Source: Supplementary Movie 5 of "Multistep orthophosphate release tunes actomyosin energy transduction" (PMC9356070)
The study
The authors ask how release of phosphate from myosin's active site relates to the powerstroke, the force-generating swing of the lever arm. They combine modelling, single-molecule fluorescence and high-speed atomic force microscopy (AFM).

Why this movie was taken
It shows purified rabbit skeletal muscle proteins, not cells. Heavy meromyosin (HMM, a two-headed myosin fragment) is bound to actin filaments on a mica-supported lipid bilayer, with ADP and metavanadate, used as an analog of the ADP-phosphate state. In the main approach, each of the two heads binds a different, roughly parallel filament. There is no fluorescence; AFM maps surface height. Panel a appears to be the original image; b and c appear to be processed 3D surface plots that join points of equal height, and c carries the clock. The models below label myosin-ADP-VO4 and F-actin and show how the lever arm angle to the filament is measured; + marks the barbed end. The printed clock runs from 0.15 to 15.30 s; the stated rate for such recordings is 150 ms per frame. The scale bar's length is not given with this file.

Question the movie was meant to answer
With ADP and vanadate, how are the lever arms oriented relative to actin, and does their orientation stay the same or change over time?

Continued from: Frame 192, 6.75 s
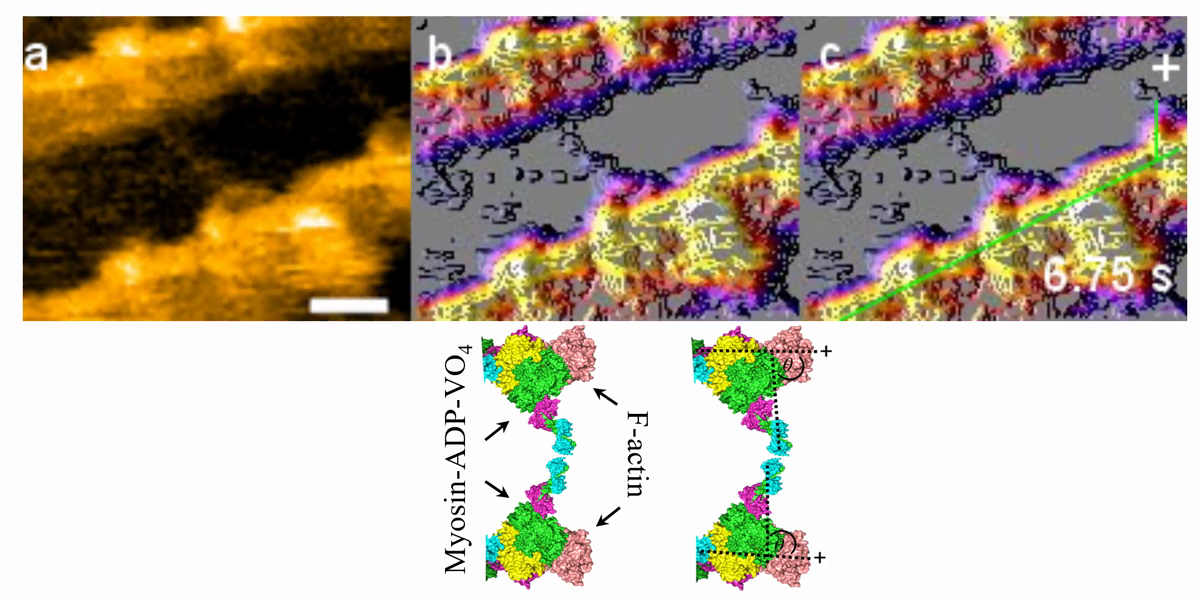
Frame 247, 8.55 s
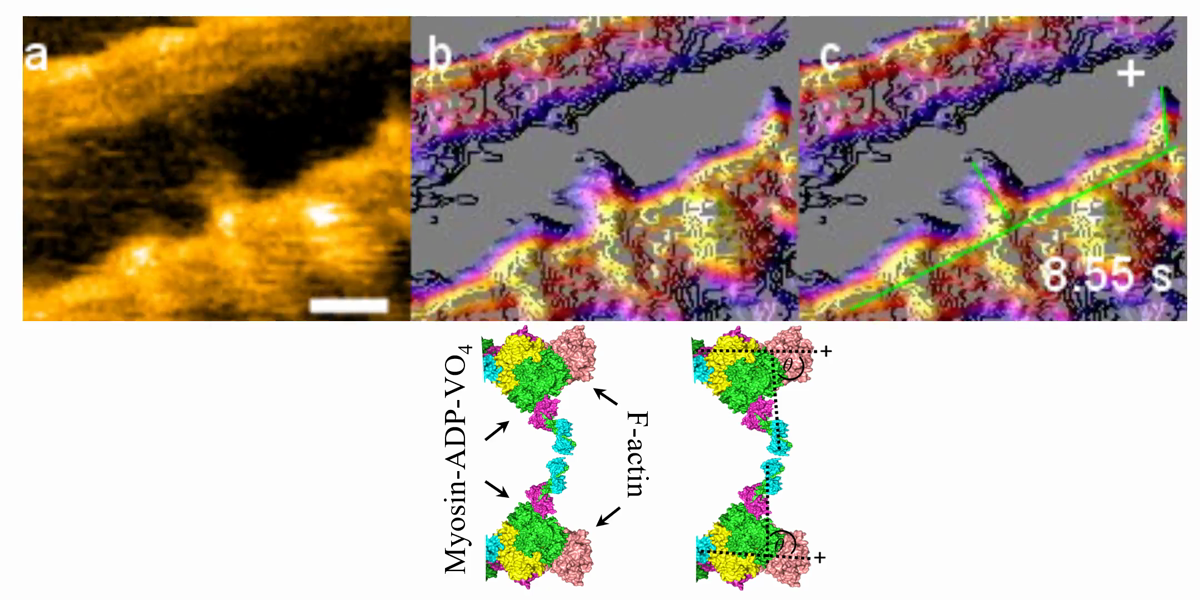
The middle head's lever on the neighbouring filament leans back to a primed posture, while the one nearest the barbed end leans far the other way, so bound heads hold different postures side by side. The middle lever reads about 59° at 7.05 s, 92-95° from 7.35 to 7.80 s, 105° at 7.95 s and 119° at 8.10 s. It then reads 63° at 8.40 s and 96° at 8.55 s. That rapid turn may exaggerate the motion: the head is broad, its shape changes less than the angle does, and the axis is drawn along different parts of it. Over 7.20-8.10 s the lever nearest the barbed end reads 47-63°, as a swung lever would, then 68-69°. The third goes from about 94° at 7.95 s to 72° at 8.10 s. All three bases persist, so the heads probably stay bound.

At 7.05 s a thin strand links the middle head to the main filament; it is fainter at 7.35 s and gone by 7.65 s. It slants more toward the pointed end than the lever does, so its pull doesn't explain the 59° lean. A similar strand reaches from the third head at 8.10-8.25 s. These could be stretched two-headed HMM bridges or tails. The main filament's tall spots are gone by 7.35 s, so any heads there bound only briefly.

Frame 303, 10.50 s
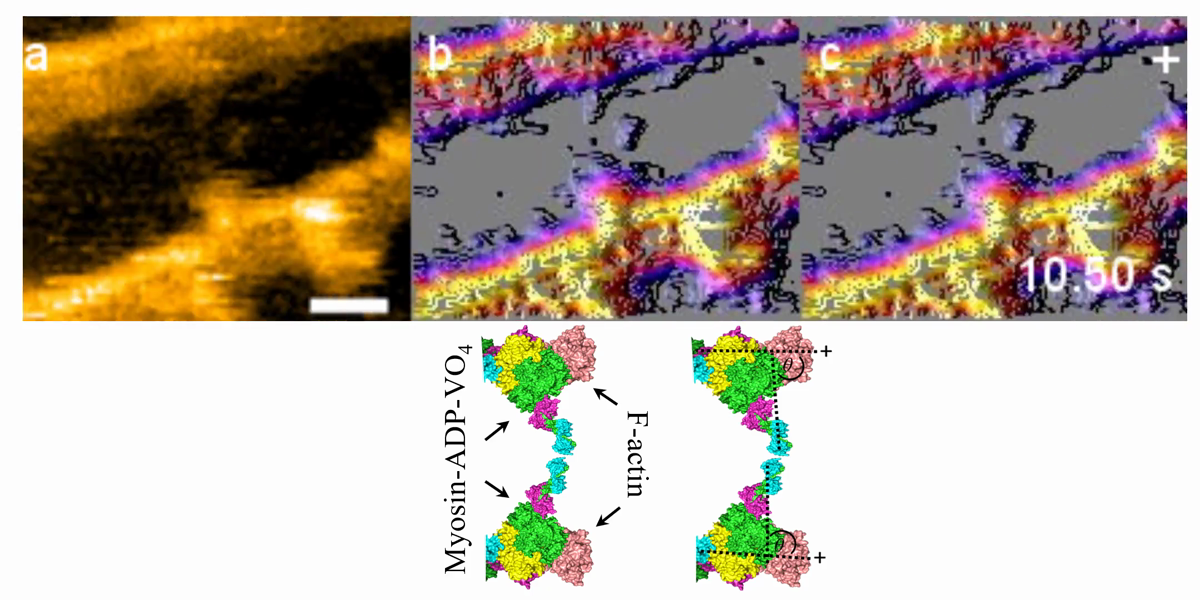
The middle head's lever on the neighbouring filament rocks between a barbed-end lean and a primed posture more than once while its base stays bound, so its posture is reversible. It reads about 98° at 8.85 s, 82° at 9.00 s, 74° at 9.30 s and 76° at 9.60 s, then 95° at 9.75 s, 71° at 10.05 s and 101° at 10.20 s. A flexible primed lever or a stroke that can reverse would both do this, and some of the change is axis placement on a broad head.

A thin strand to the main filament appears at 9.00 s, stays clear through 9.30 s and then breaks up. A strained bridge may be pulling the lever over, but the lean remains at 9.60 s and recurs at 10.05 s, when no strand is seen. The lever nearest the barbed end reads about 74° at 8.85 s, 67° at 9.60 s and 86° at 9.90 s on a short arm.

The third head's tall knob disappears between 9.00 and 9.15 s, leaving a smooth actin edge, probably through detachment or tip disturbance. At 10.50 s no axis is drawn and the middle arm is a low, broken shelf, so its posture is unknown.

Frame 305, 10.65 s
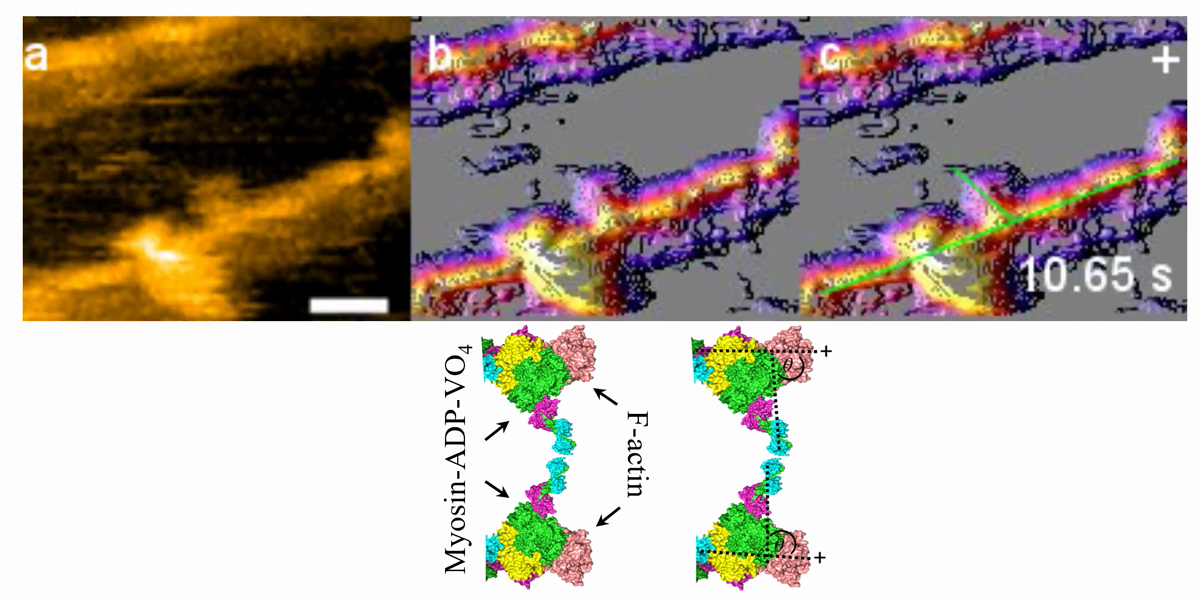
The middle head's lever on the neighbouring filament now leans toward the pointed end, on the primed side and opposite to a powerstroke. It reads about 119° from the barbed-end direction, as far back as at 8.10 s, after about 101° at 10.20 s and no axis at 10.50 s. The low shelf has become a short, distinct projection at nearly the same place along actin, so the same head probably stayed bound. This time the projection itself visibly leans back, though the axis follows its pointed-end side, so the angle may be overstated, and one frame can't show whether it will last. No strand or bridge joins the other filament, so a visible tether isn't needed to explain it; flexing of a primed lever fits.

The tall mass on the opposite flank near the barbed end is gone, while another now stands tall farther toward the pointed end, near the site the third head left. Separate unbinding and binding is likelier than sliding, because the middle projection hasn't moved along with them.

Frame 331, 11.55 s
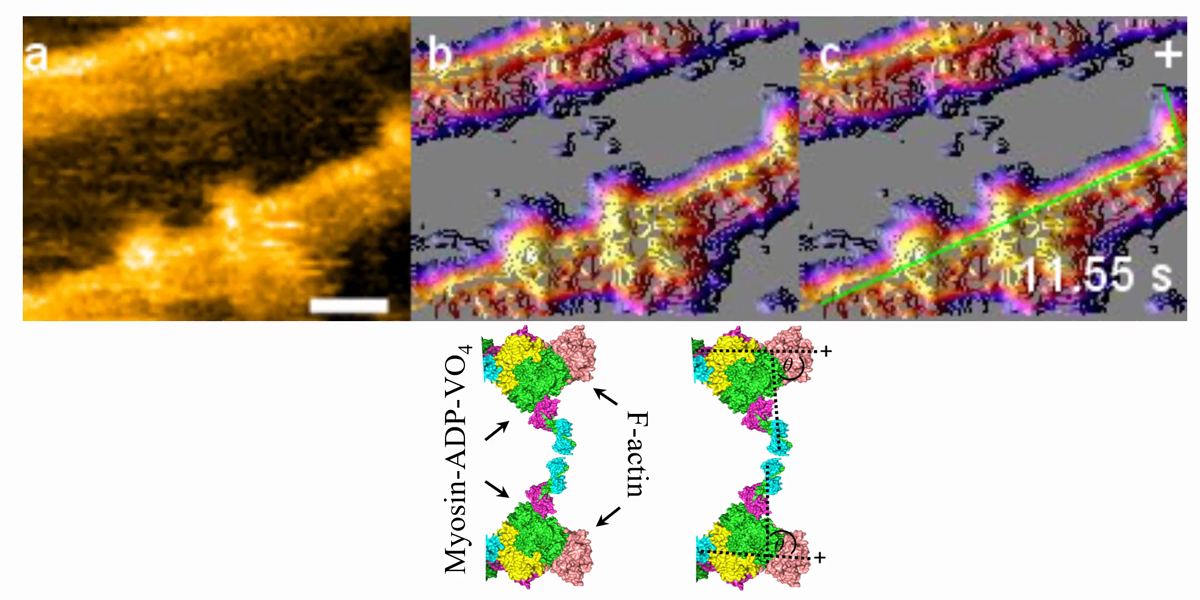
The middle head's lever on the neighbouring filament tips toward the barbed end as a thin bridge to the main filament re-forms, so the backward lean at 10.65 s was brief. It goes from about 119° to 62° at 10.80 s, then 71° at 11.25 s and 75° at 11.40 s. The tip moves about four times as far as the base, as in a powerstroke, and the head's own shape straightens too, though by less than the drawn axis. This is the most stroke-like change so far. But vanadate occupancy is invisible, and this lever has already swung both ways.

The strand, probably the HMM partner or tail, appears at 10.80 s, is clearest at 10.95 s, and is gone by 11.40 s. Its direction at 10.80 s is close to the lever's, so tension could hold the lean, yet the lean outlasts it. A stroke could instead have brought the tip within reach. The head nearest the barbed end reads about 81-92°.

A tall knob sits near the lost third head's site from 10.80 s through 11.55 s, consistent with rebinding. Streaked protein on the opposite flank is probably loosely held.

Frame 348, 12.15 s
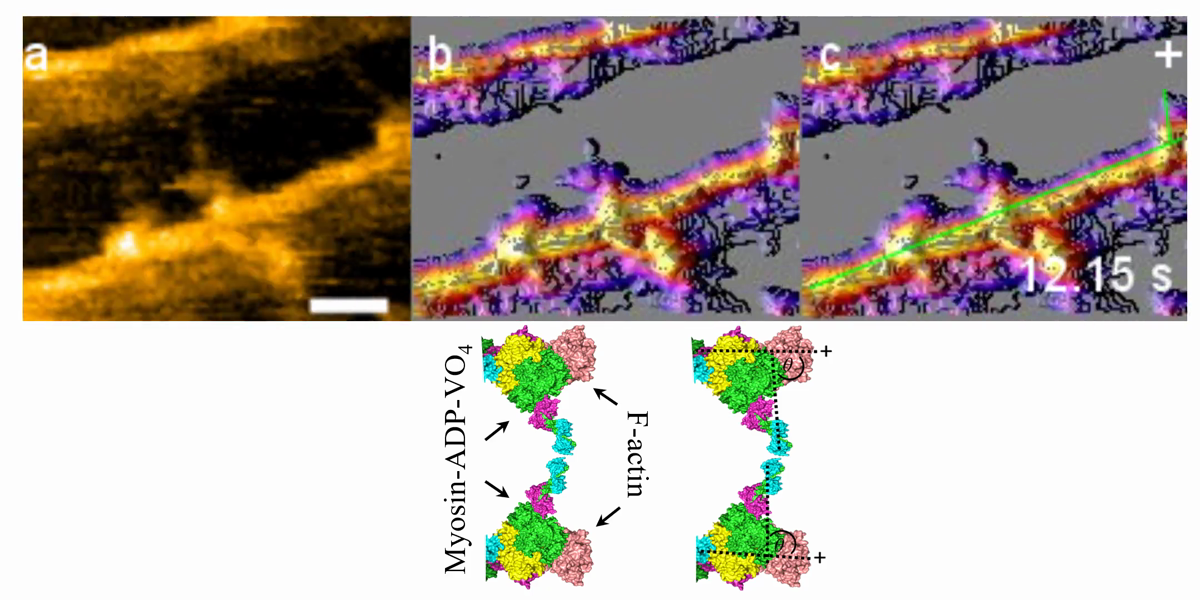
A head is measurable again at the lost third head's site on the neighbouring filament, strengthening the case for rebinding, and its lever leans toward the barbed end. It reads about 62° at 11.85 s and 52° at 12.00 s, at or below the lowest reading at this site from 6.15 to 8.10 s, when it ranged from 58° to 94°. A swung lever would look like this, whether or not vanadate has left, but the arm is short and no axis follows at 12.15 s.

The middle lever reads about 66° at 11.85 s as a thin strand again reaches the main filament; the strand breaks up by 12.00 s. The lean was already present at 11.40 s, so tension may sustain it rather than start it. By 12.15 s its outer end spreads toward the pointed end, perhaps recoiling or freely moving. The head nearest the barbed end reads about 86° at 11.70 s, then 73-75°.

The opposite flank's streaks clear into a distinct arm joining actin at 12.15 s, so "loosely held" was too broad: some of that protein is probably a bound head.

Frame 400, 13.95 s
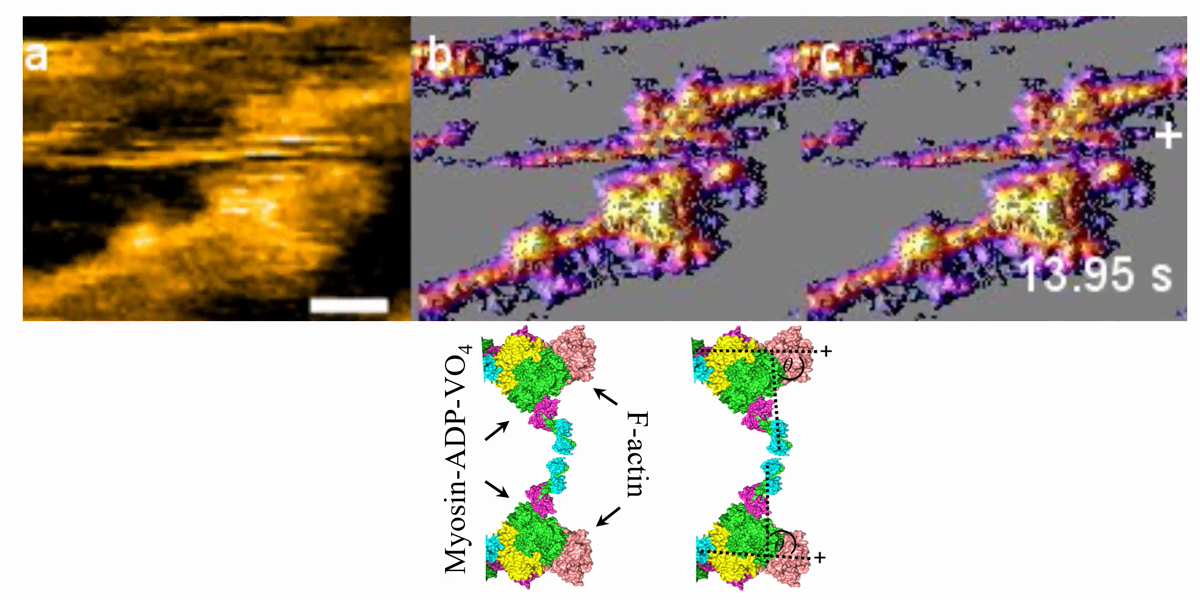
The heads on the neighbouring filament keep changing posture while bound, until a larger disturbance ends measurement. The third lever's 52° lean reverses: it reads 87° at 12.45 s, 78° at 12.75 s, 94° at 12.90 s, 73° at 13.05 s and 82° at 13.35 s, so any swing there was reversible. The middle lever goes from about 101° at 12.45 s to 74°, 87°, 69° at 13.05 s and 104° at 13.20 s. The head nearest the barbed end stays at 78-87° until 12.90 s, then jumps from 95° to 64° as the middle lever goes the other way. Neighbours therefore don't swing together. But the middle head's shape hardly changes between 13.05 and 13.20 s, so part of that jump is where the axis was drawn.

At 12.45 s a broken strand slants from the middle head toward the pointed end, just when its lever leans back. My link between strands and barbed-end leans was therefore too simple: tension could bias the lever either way, depending on where its partner sits. Strands come and go through 13.35 s and are gone by 13.65 s, leaving a short, broad head.

A gap in the filament near the barbed end appears at 13.65 s. By 13.95 s both filaments look displaced or disrupted, with streaks and a tall mass around the middle site. The tip probably disturbed the proteins or bilayer; filament breakage is possible, but a powerstroke wouldn't explain such widespread disruption.

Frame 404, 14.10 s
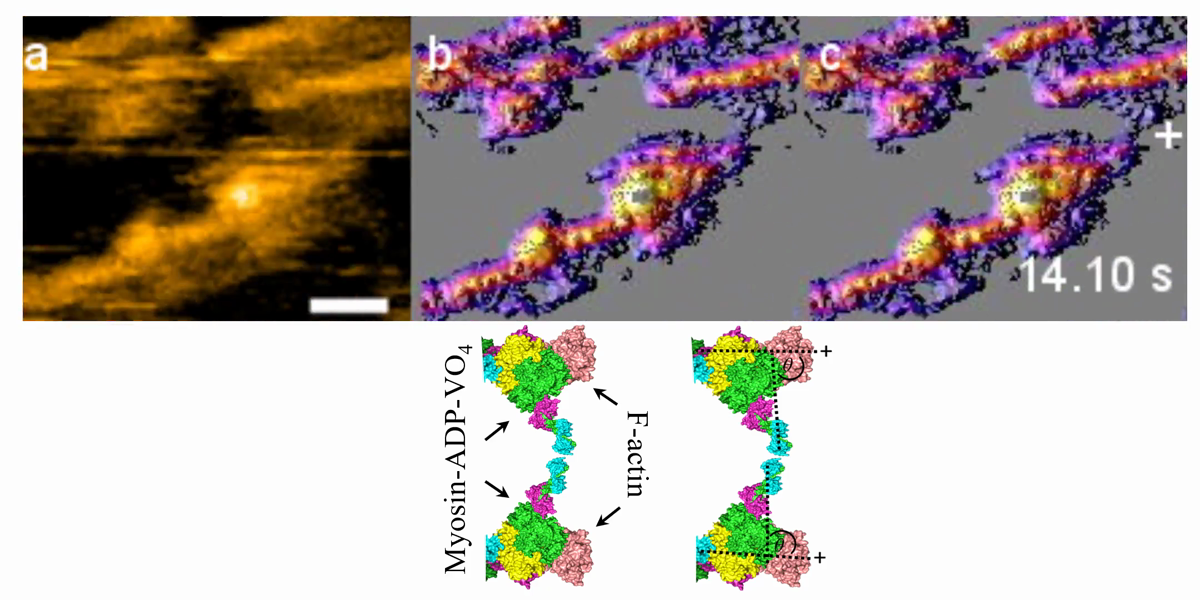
The disturbance is easing on the filament that carried the middle head but persists on the other, so the system is only partly recovering. By 14.10 s the streaked mass near the middle site has condensed into one tall, compact knob with a broad shoulder toward the barbed end. From there toward the pointed end, actin is again a narrow, continuous ridge, with a second knob still at nearly the same place. That weakens breakage for this stretch. The tall knob could be one bound head, several crowded heads or displaced protein settling onto actin.

The other filament now appears as offset pieces and clumps. It may have broken or moved on the bilayer, though movement during a line-by-line scan could also split its image.

The space between the filaments is largely clear, with no bridge visible. No axis is drawn and no distinct lever emerges, so this interval can't show whether any head is primed or swung; binding alone doesn't reveal posture.

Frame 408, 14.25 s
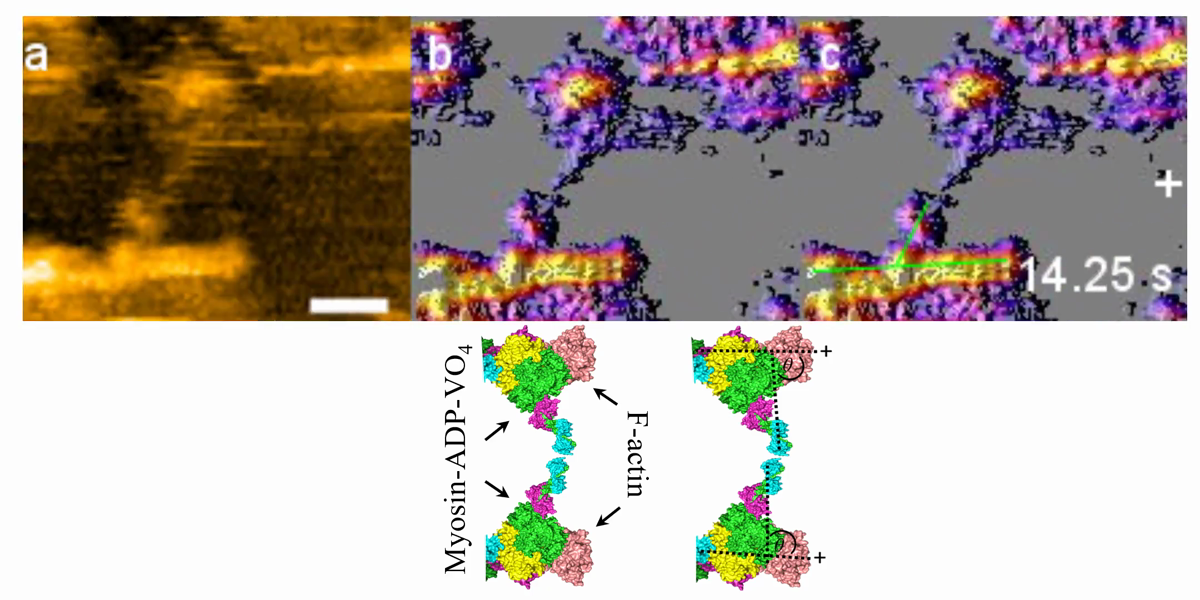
The filament that carried the middle head settles into a straight ridge again, but it now stops bluntly beyond the head toward the barbed end, with bare surface where actin would continue. That revives breakage, near the gap first seen at 13.65 s; my case against it holds only for the stretch toward the pointed end. A filament bent out of place or split by motion during the scan could look similar.

A distinct HMM head stands on this filament, its lever about 60° from the barbed-end direction by my estimate. A thin, uneven strand runs from its tip, slanting toward the barbed end, to a tall mass near the gap in the other filament. The mass may hold the partner head or displaced protein. Tension along that strand would pull the lever the way it leans, so a swung lever isn't required. After such a large displacement, I can't confirm this is the middle head, so the change isn't evidence of a stroke.

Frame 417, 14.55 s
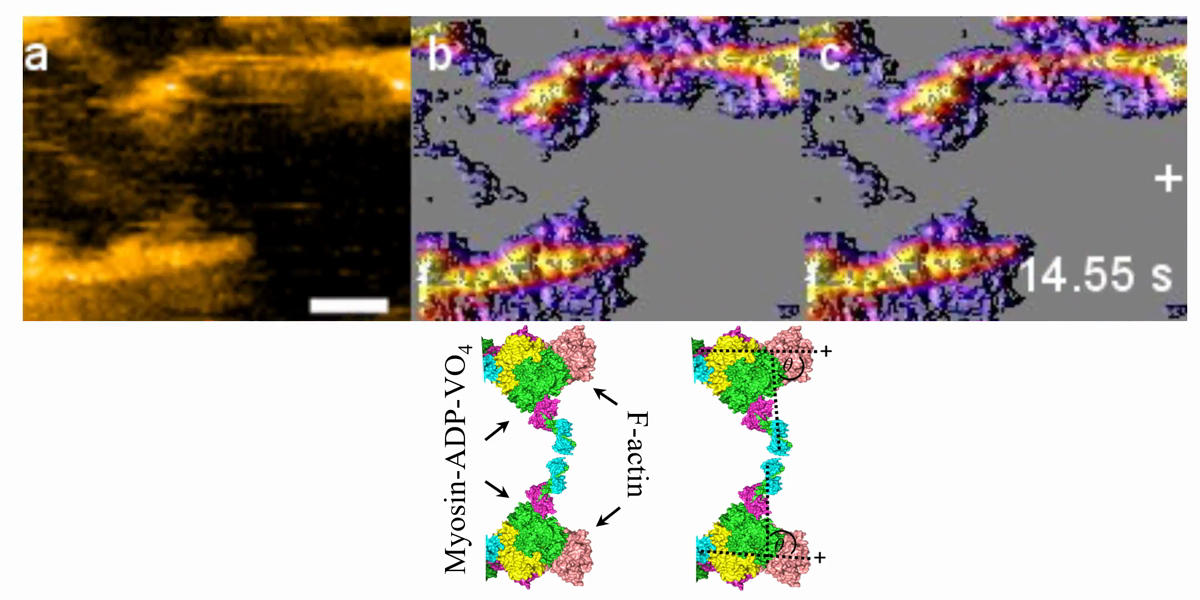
The HMM link between the filaments lets go, and the bound head no longer holds its barbed-end slant, as expected if tension rather than a completed stroke had tilted the lever. By 14.40 s the strand is gone and the head is a short stub with a spread tip, standing roughly across actin. By 14.55 s it is a low, broad mound somewhat nearer the barbed end. No axis is drawn in either frame, so this reversal is only suggestive; the head may be mobile, folded against actin or partly detached.

The other filament's offset pieces join into one bent, continuous ridge by 14.55 s. That favours a filament displaced and split by scanning over my earlier breakage, since rejoining so quickly is unlikely. The tall mass near the gap was therefore probably at least partly actin. By contrast, the head-bearing filament keeps its blunt barbed-side end throughout, which strengthens the case for breakage there.

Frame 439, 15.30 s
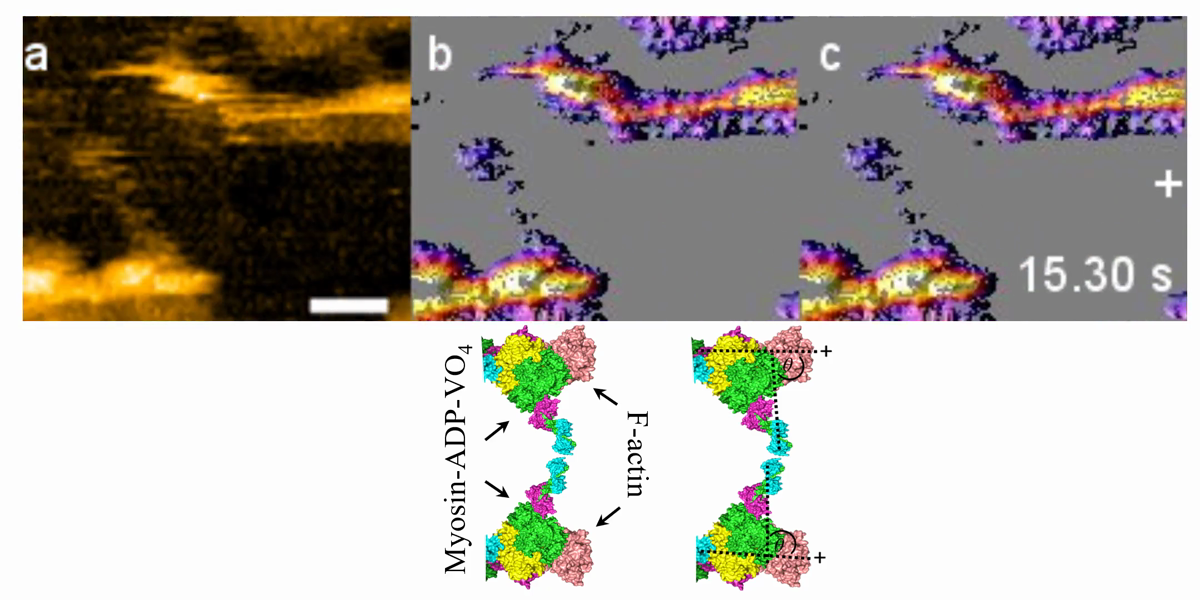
The bound HMM head leans toward the barbed end and stands up again within 0.3 s, so the recording ends without a lasting one-way swing. After its low-mound phase, the lever reappears at about 49° at 14.85 s, with faint fragments reaching toward a partner at about 87° on the other filament. By 15.15 s it reads about 90° as a broken strand from its tip slants toward the pointed end, still there at 15.30 s. The lever shifts the same way as the strand without lining up with it, and its drawn base sits nearer the barbed end, so tension, a shift along actin and axis placement could all contribute.

The other filament splits into offset pieces and joins into a kinked ridge by 15.30 s, supporting repeated displacement during scanning. The blunt end draws closer to the head until about 15.00 s, perhaps through actin loss or tip damage.

Across the movie, 115 lever readings span 47-119°, with a median near 78°. The study's ADP-only recordings, measured the same way, centre near 57°. The levers here are therefore more upright than swung ADP heads, as vanadate should make them, but about half fall below 80°, where most ADP levers lie. That fits either flexible primed heads or heads moving reversibly between primed and swung postures; vanadate occupancy remains unseen.

